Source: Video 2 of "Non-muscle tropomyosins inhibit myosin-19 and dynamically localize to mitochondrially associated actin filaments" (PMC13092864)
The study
The authors ask whether tropomyosins, proteins that bind along actin filaments, affect how the mitochondrial motor myosin-19 (Myo19) works with actin, using purified proteins and HeLa cells. This movie contains no cells.

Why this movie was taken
It compares in vitro gliding assays over a range of motor concentrations. Truncated human Myo19 (Myo19-3xIQ, biotinylated, made in Sf9 cells) is fixed to a neutravidin-coated surface; rabbit skeletal muscle actin filaments stabilised with fluorescent (rhodamine) phalloidin are added with ATP. Only actin is visible (grey-white on dark); the motors are not. Five panels, left to right, are labelled 25, 50, 75, 100 and 150 nM, taken as the Myo19 concentration. All come from one Myo19 preparation on one day, at 37 °C. No tropomyosin is mentioned for these panels, so they appear to be without it. One frame per second; the printed clock runs from 00:00 to 01:00 (min:s). Scale bar 5 µm.

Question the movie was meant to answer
How do actin filaments behave on surfaces prepared with different concentrations of Myo19?

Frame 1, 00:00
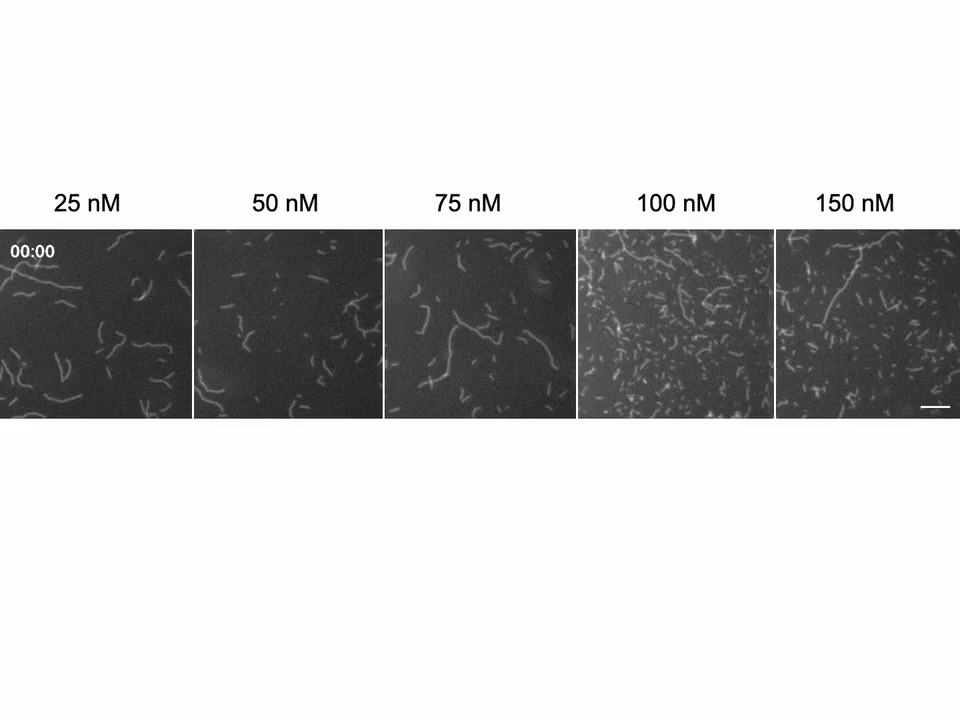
Myo19 normally sits on the mitochondrial outer membrane and pulls on actin; here the geometry is reversed. Truncated motors, each with a head and a three-IQ lever arm, are anchored to the surface, and ATP is supplied. Each ATPase cycle should let a head bind actin, swing its lever and release, so that many heads together push a filament across the surface. Myo19 is known from other work to be plus-end directed, so a filament should glide with its minus end leading. Phalloidin stabilises the filaments against depolymerisation, so a filament that shortens has more likely broken. The experiment varies motor density: too few heads may let filaments swivel or detach, whereas many heads hold them firmly but may also resist one another or tear the actin.

At time zero, filaments are already held near the surface in all five panels, in focus and many of them bent. At 25–75 nM they are sparse and often several micrometres long. At 100 and 150 nM, many pieces of about 1–2 µm crowd the surface among a few long filaments. Denser motors probably capture more short filaments, or had already fragmented some before recording; uneven actin loading could contribute, since 100 nM looks more crowded than 150 nM. One frame cannot show whether anything is gliding.

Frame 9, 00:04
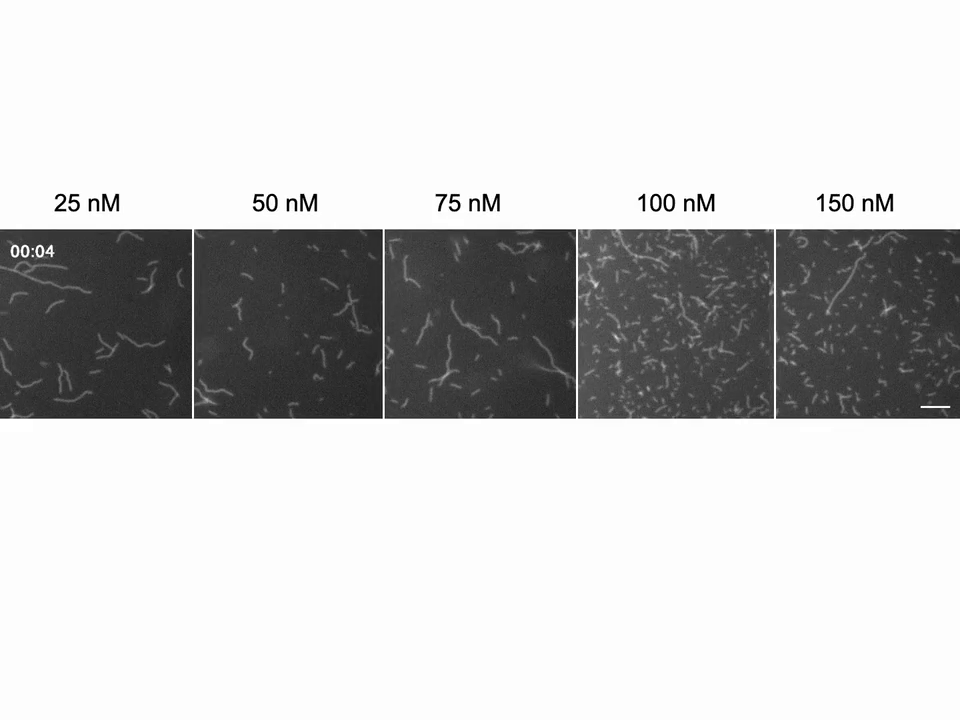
Surface-bound Myo19 is actively moving actin: filaments glide in all five panels, so even the 25 nM surface carries enough working heads. Longer filaments slide along their own curved paths, which suggests many heads along their length turning over ATP. At 75 nM, the bent filament draws its free upper end down along its track, and its neighbour slides the other way along its length. The long 150 nM filament withdraws its tail through its existing curve.

Isolated filaments typically travel at 0.44–0.51 µm/s at 25–75 nM but only about 0.35 µm/s at 100 nM and 0.37 µm/s at 150 nM, so the denser surfaces already look somewhat slower rather than faster. If Myo19 is plus-end directed here, each leading end is the minus end.

Blurred, branching strands appear at the front of one 75 nM filament, probably another filament or a loosely held segment moving out of focus. At 150 nM, a gap opens by 00:03 at the sharp bend near the front of the long filament. It may have broken there, but other filaments cross at that spot, so the end of an overlap is also possible.

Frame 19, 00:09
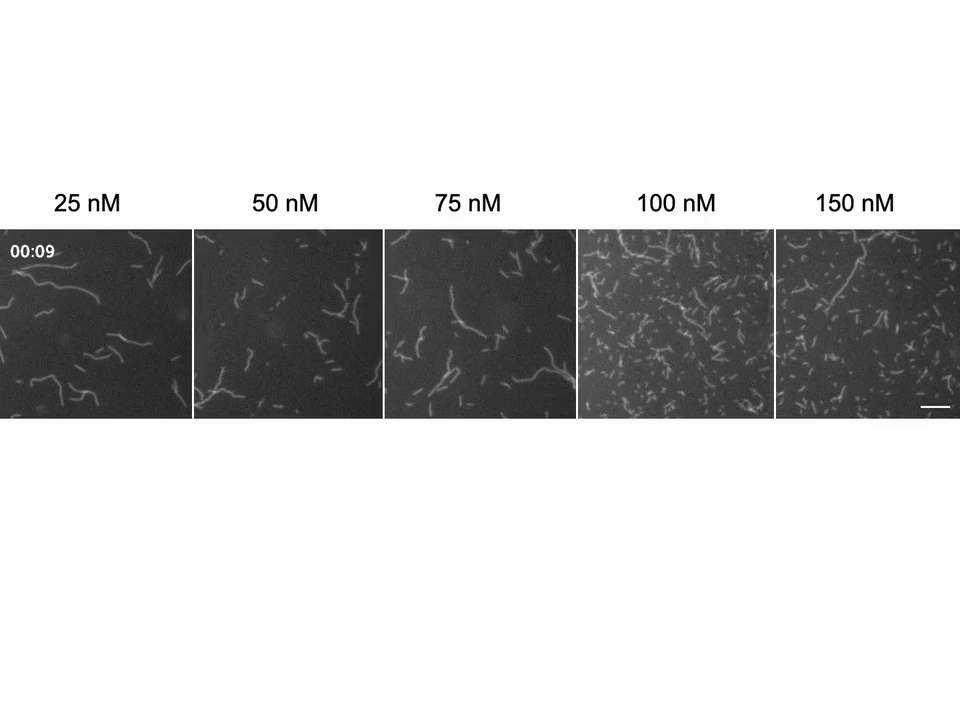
Myo19 heads have now captured actin that was loosely held. At 75 nM, the blurred strand noted at 00:04 sharpens by about 00:07 and lies as a long curved filament on the surface. The blur was therefore probably a free segment swinging above the motors, which more heads then bound as it came within reach.

Gliding continues in all panels at a steady pace, near 0.5 µm/s for filaments at 25–75 nM and a little under 0.4 µm/s at 100 and 150 nM. The long 150 nM filament keeps withdrawing along its curve. At 75 nM, one filament's leading end curls through a U-turn as it keeps advancing, so its front is being steered rather than stalled; heads probably caught the wandering tip at successively different angles.

Also at 75 nM, an L turns into a cross by 00:06. Its two arms were separate filaments at 00:00–00:02, and they met only around 00:04, so each is simply sliding across the other. This is overlap, not a break at a bend.

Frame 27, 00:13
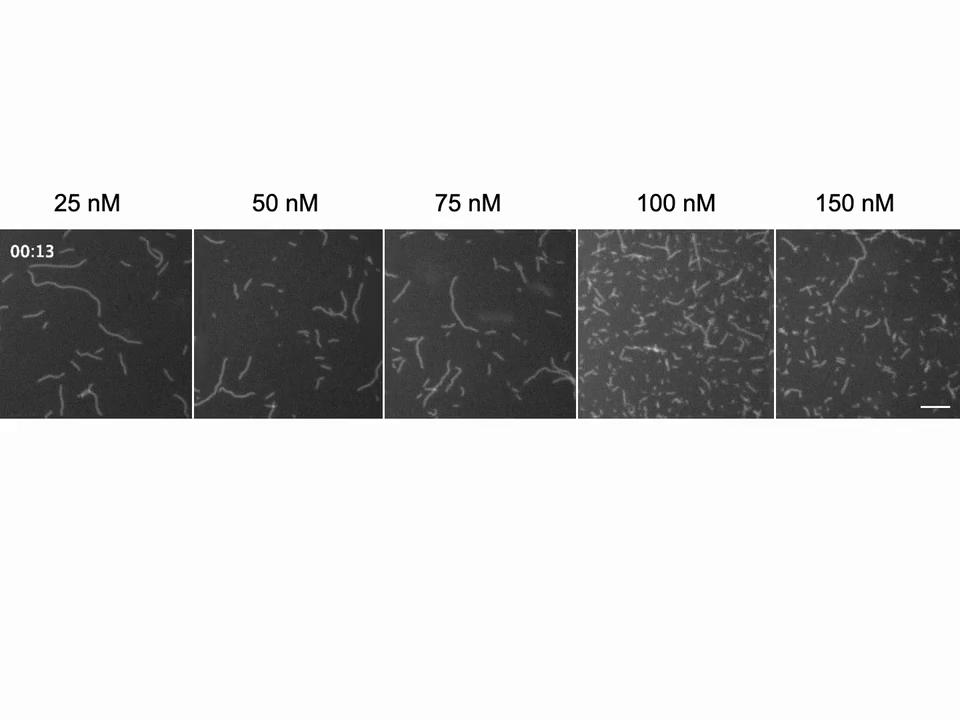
Myo19 heads keep driving actin at a steady pace, but not all actin near the surface is held. At 75 nM, the filament captured earlier glides along its own curve, its tail retreating about 2 µm in 4 s (roughly 0.5 µm/s). One filament at 25 nM and the long one at 150 nM withdraw at about 0.4 µm/s. A steady rate suggests ATP is not yet limiting.

Just behind the tail of the other long 75 nM filament, a bright speck touches the surface at 00:11 and then spreads into a diffuse streak several micrometres long by 00:13. This is probably a free filament swinging just above the motors, held briefly at one point and not yet along its length.

The cross at 75 nM comes apart by 00:12 into two filaments leaving in different directions, as expected of two independently driven filaments.

At 100 nM, one of the longest filaments parts at a bend between 00:10 and 00:11, and a gap opens as its front slides away. It had no doubled brightness there beforehand, so it was probably torn, although crossing pieces make this less than certain. A beaded strand nearby is either newly landed actin or fragments lining up.

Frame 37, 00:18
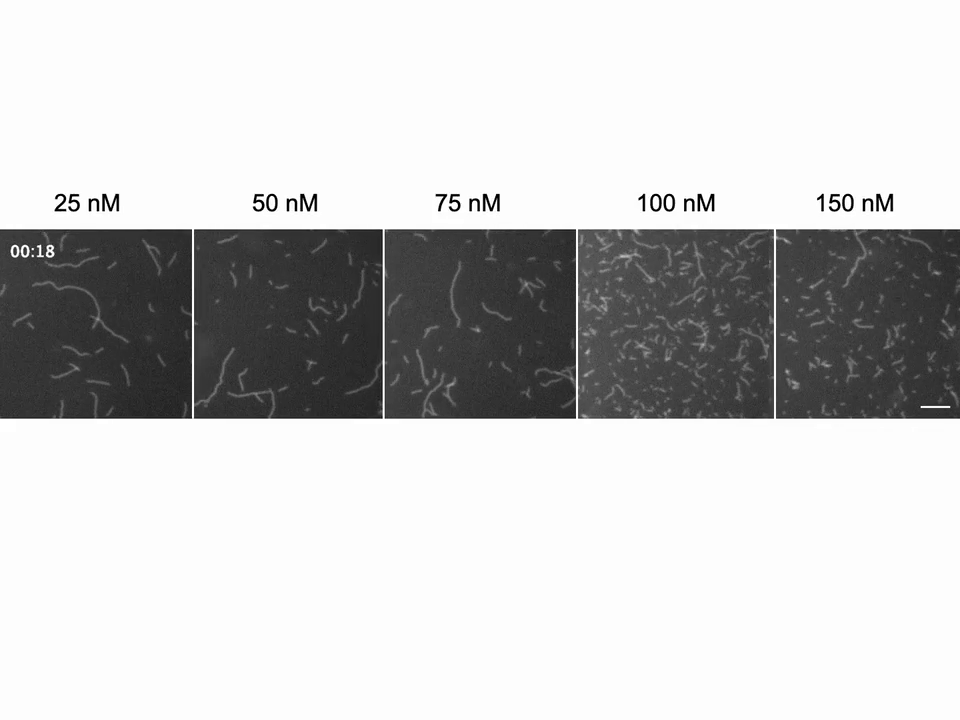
Myo19 heads keep pushing filaments at undiminished speed, now routing them over and past one another. At 25 nM, the long filament advances along its curve while another approaches from ahead, so they briefly look like one strand and by 00:18 cross. This is overlap rather than joining. At 50 nM, the crossed filaments near the lower edge draw apart, as expected if each follows its own polarity.

The long 75 nM filament slides out of its bend and straightens, both ends shifting about 3 µm in 5 s (roughly 0.5–0.6 µm/s). The 150 nM filament withdraws its free end by about 2.2 µm (roughly 0.45 µm/s), so denser motors keep it moving but do not drive it faster. Its body runs through a sharp, stationary Z-shaped bend, which heads must force each part of the filament to follow; such a kink concentrates strain in actin.

From 00:15 a sharp filament lies where the 75 nM streak was blurred at 00:13, so that actin was probably captured along its length rather than lost. At 100 nM, the beaded strand separates into short pieces, favouring temporary alignment, although breakage remains possible.

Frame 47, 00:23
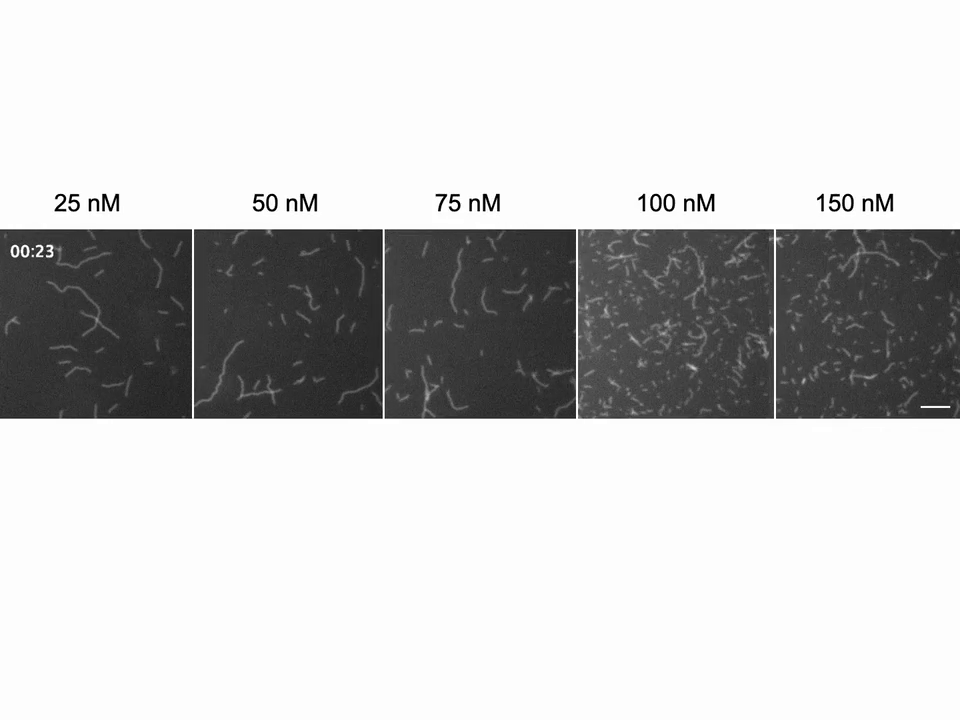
Myo19 heads at 150 nM now tear the filament they are driving. Between 00:18 and 00:19 the long filament parts at its sharp Z-bend, and the two new ends slide past each other. Its brightness was that of a single filament across the bend before the gap, so this is most likely true severing rather than two overlapping filaments separating. Both pieces keep gliding the same way along the old path, the rear one at about 0.4 µm/s, as pieces sharing one polarity should. Heads on either side of the kink probably strained it until it failed.

Meanwhile actin lands from above. A second strand several micrometres long appears across the break, blurred at 00:20 and sharp by 00:22, too quickly to have glided in. It was probably captured from just above the surface and is unlikely to be a true branch, since no branching protein is listed.

At 25 nM, the apparent single strand opens into an X as the long filament withdraws its tail about 2.5 µm, which supports overlap rather than joining. The long 75 nM filament glides at 0.4–0.5 µm/s with its leading part now bent. At 100 nM, short pieces briefly line up with a longer filament at 00:23, which exaggerates its length.

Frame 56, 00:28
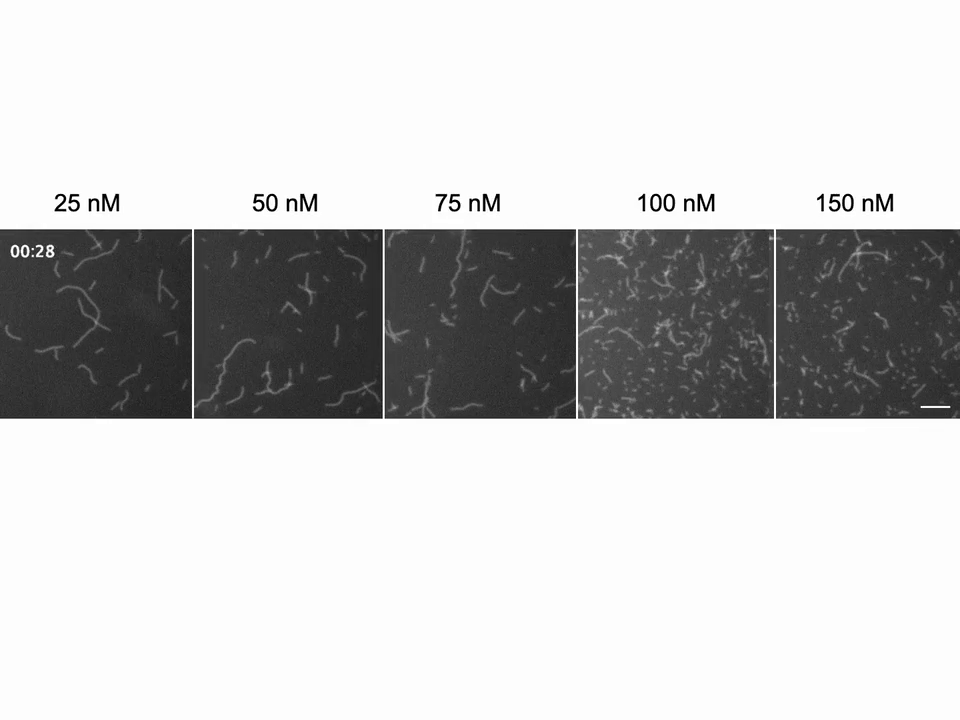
Myo19 heads keep every surface active, and obstacles now seem to reshape the filaments they push. At 75 nM, the long filament's tail advances about 2.5 µm in 5 s (roughly 0.5 µm/s) while its body turns wavy. This suggests that heads along it drive different stretches unevenly, or that the rear pushes against a held-up front. Flexible actin can take up that compression by buckling, and no break is visible here.

Beside it, two separate filaments glide together and, from about 00:25, look like one hook. They more likely touch or overlap than anneal, as the apparent single strand at 25 nM did before opening into an X. That X is now a fork, as its filaments keep sliding independently.

At 50 nM, one filament travels around its own bend and the long one extends its front, both at a similar pace.

At 150 nM, the strand captured at 00:20 is now fully held and forms an arc, its front and tail each shifting about 2 µm in 5 s (roughly 0.4–0.5 µm/s). The two pieces of the severed filament move on beneath it: the front piece slides toward the edge of the field, while the rear piece pushes its new leading end out past the junction by 00:28.

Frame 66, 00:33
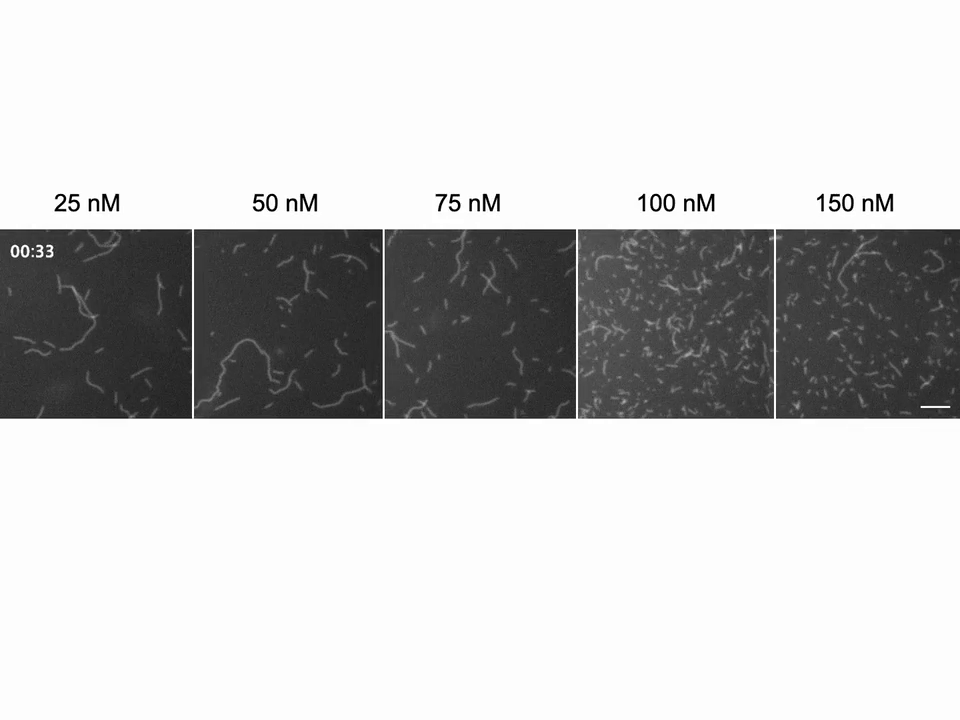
Myo19 heads still drive filaments independently, and this interval shows why apparent joins between filaments should not be trusted. At 75 nM, the hook opens into an X by about 00:31 as its two filaments slide across each other, which confirms overlap rather than annealing. At 25 nM, the fork closes again into nearly one strand, doubled in its upper part, probably because each filament slides along the other's track.

At 50 nM, the long filament's front turns downward and meets a neighbour's upright arm, forming a large arch. The arch lengthens faster than gliding alone would allow, so it probably combines both filaments. Its left leg is becoming wavy, as if the rear were being driven into a slower stretch ahead.

The wavy 75 nM filament draws its tail up about 2.5–3 µm in 5 s (roughly 0.5–0.6 µm/s), so any hold-up at its front has not stalled it. At 150 nM, the arc's lower end advances about 2 µm as its opposite arm withdraws, and the rear piece of the severed filament crosses it at a similar pace, so a torn filament keeps being transported. Short pieces still dominate at 100 nM, without clear severing in this interval.

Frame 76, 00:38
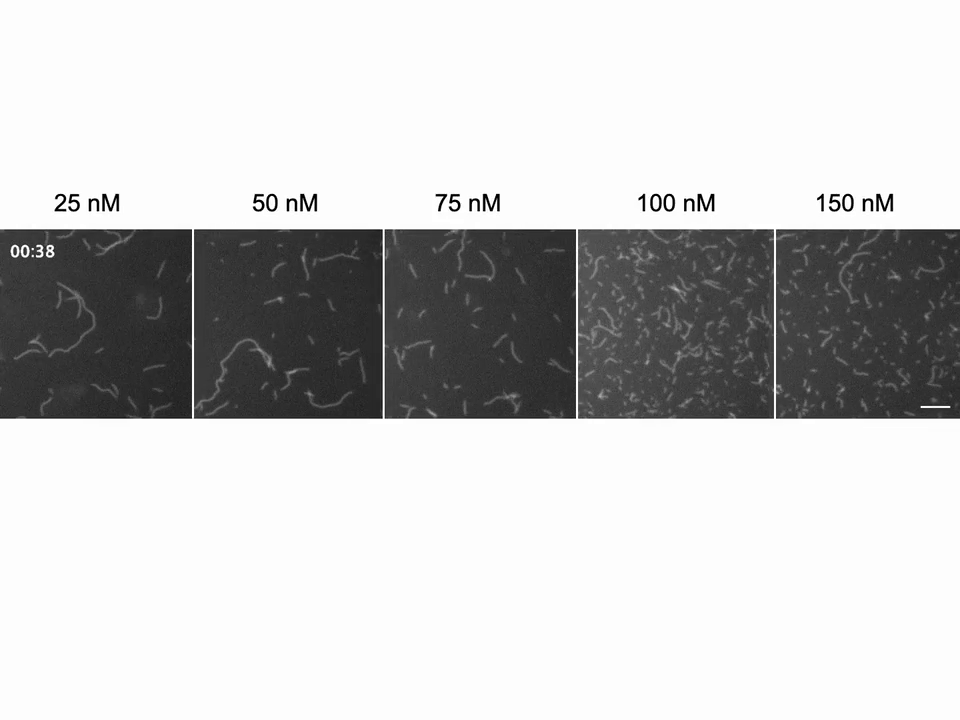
Myo19 heads keep each filament on its own course, and the 50 nM arch now bears this out. By 00:38 its right arm no longer runs continuously into the neighbouring filament below, and a bright, doubled stretch appears on its shoulder. This supports two filaments sliding over each other rather than one long one. At 25 nM, the nearly merged strand reopens into a small fork at its upper end, as independent drive would predict.

At 75 nM, the X closes into a hook and then an open loop. One filament probably follows a curved path while its partner slides clear, though overlap may complete part of the loop. The wavy filament draws its tail up by roughly 2 µm in 5 s, and the 150 nM arc's lower end advances similarly (about 0.4–0.5 µm/s), so dense motors still cause no obvious stall. At 100 nM, a bright strand spreads into several streaks, probably bunched filaments separating; severing cannot be resolved in that crowd.

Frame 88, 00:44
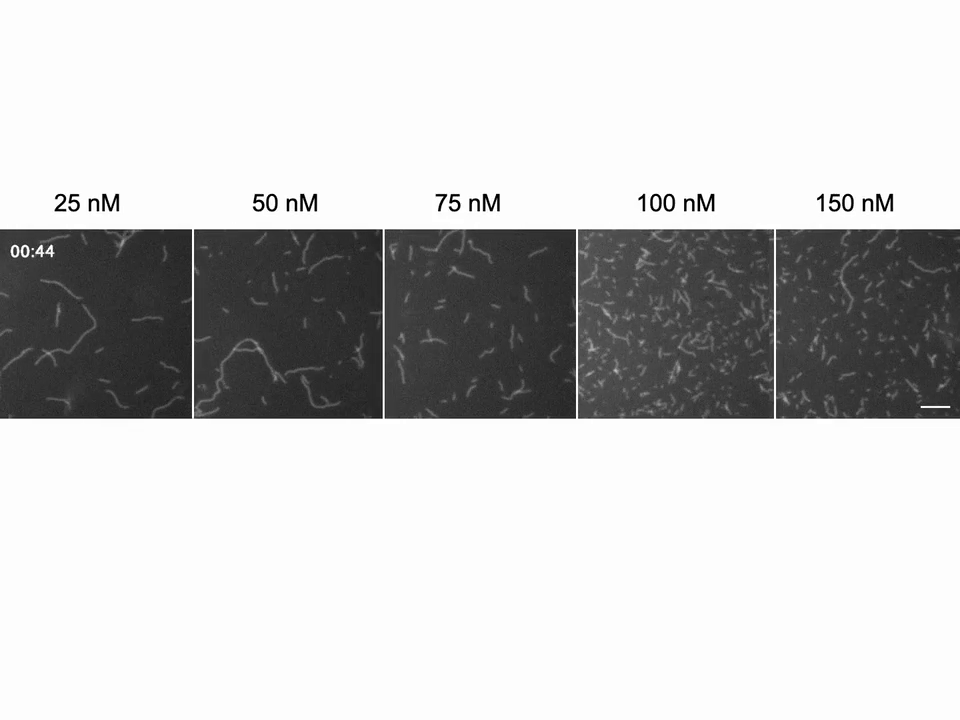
Myo19 heads are now finishing the separations they started, as each filament follows its own polarity. At 25 nM, the fork resolves into what looks like one large arc, but its upper part is the filament that had been sliding up the other's track: its front runs outward about 3 µm in 6 s (roughly 0.5 µm/s) while the other's tail recedes the opposite way. By 00:44 their ends barely overlap. Inside the arc, two short filaments slide together and look like one rod. Nearby, a hooked filament slides out of its bend and straightens at about 0.4 µm/s, its tail following the path of its front.

At 50 nM, the arch shows two distinct strands at its apex, strengthening the case for overlapping filaments. The 75 nM loop comes apart at about 00:39–00:40 into the two filaments that formed it, and a many-armed cluster elsewhere in that panel resolves into a few separate filaments, two of them still crossing.

At 150 nM, the arc's lower end advances and its upper end withdraws by a similar distance, about 2 µm each, so this filament stays intact while the rear piece of the severed one slides clear of it. Short pieces at 100 nM keep rearranging without resolvable severing.

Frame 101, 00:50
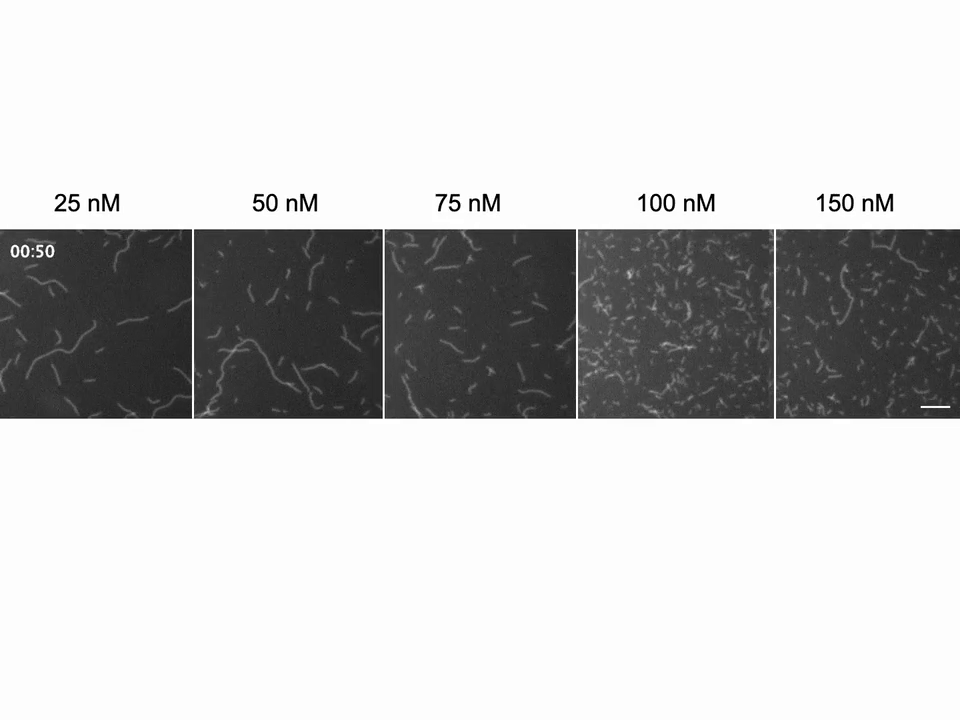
Myo19 heads have now pulled apart the large 25 nM arc, and the direction of travel tells us what it was. From about 00:45 a gap opens in its upper arm. One part then glides away up and outward while the other draws its tail around the bend and pushes its front down, each roughly 2–4 µm in 6 s. Pieces of one broken filament should share polarity and move the same way, so these were two oppositely oriented filaments lying end over end. The rod beside them likewise separates by 00:46 into two short filaments going opposite ways.

At 50 nM, the strand at the arch's apex slides out across its left leg, again showing independent drive. The tail of the long filament that forms the leg enters the field at about 00:46, and the leg is still continuous but kinked. A T-shaped pair at 75 nM separates by 00:50.

The 150 nM arc's lower end advances about 2 µm (roughly 0.4 µm/s) while its upper end follows, so dense heads still sustain gliding. At 100 nM, short pieces bunch into streaks, without resolvable severing.

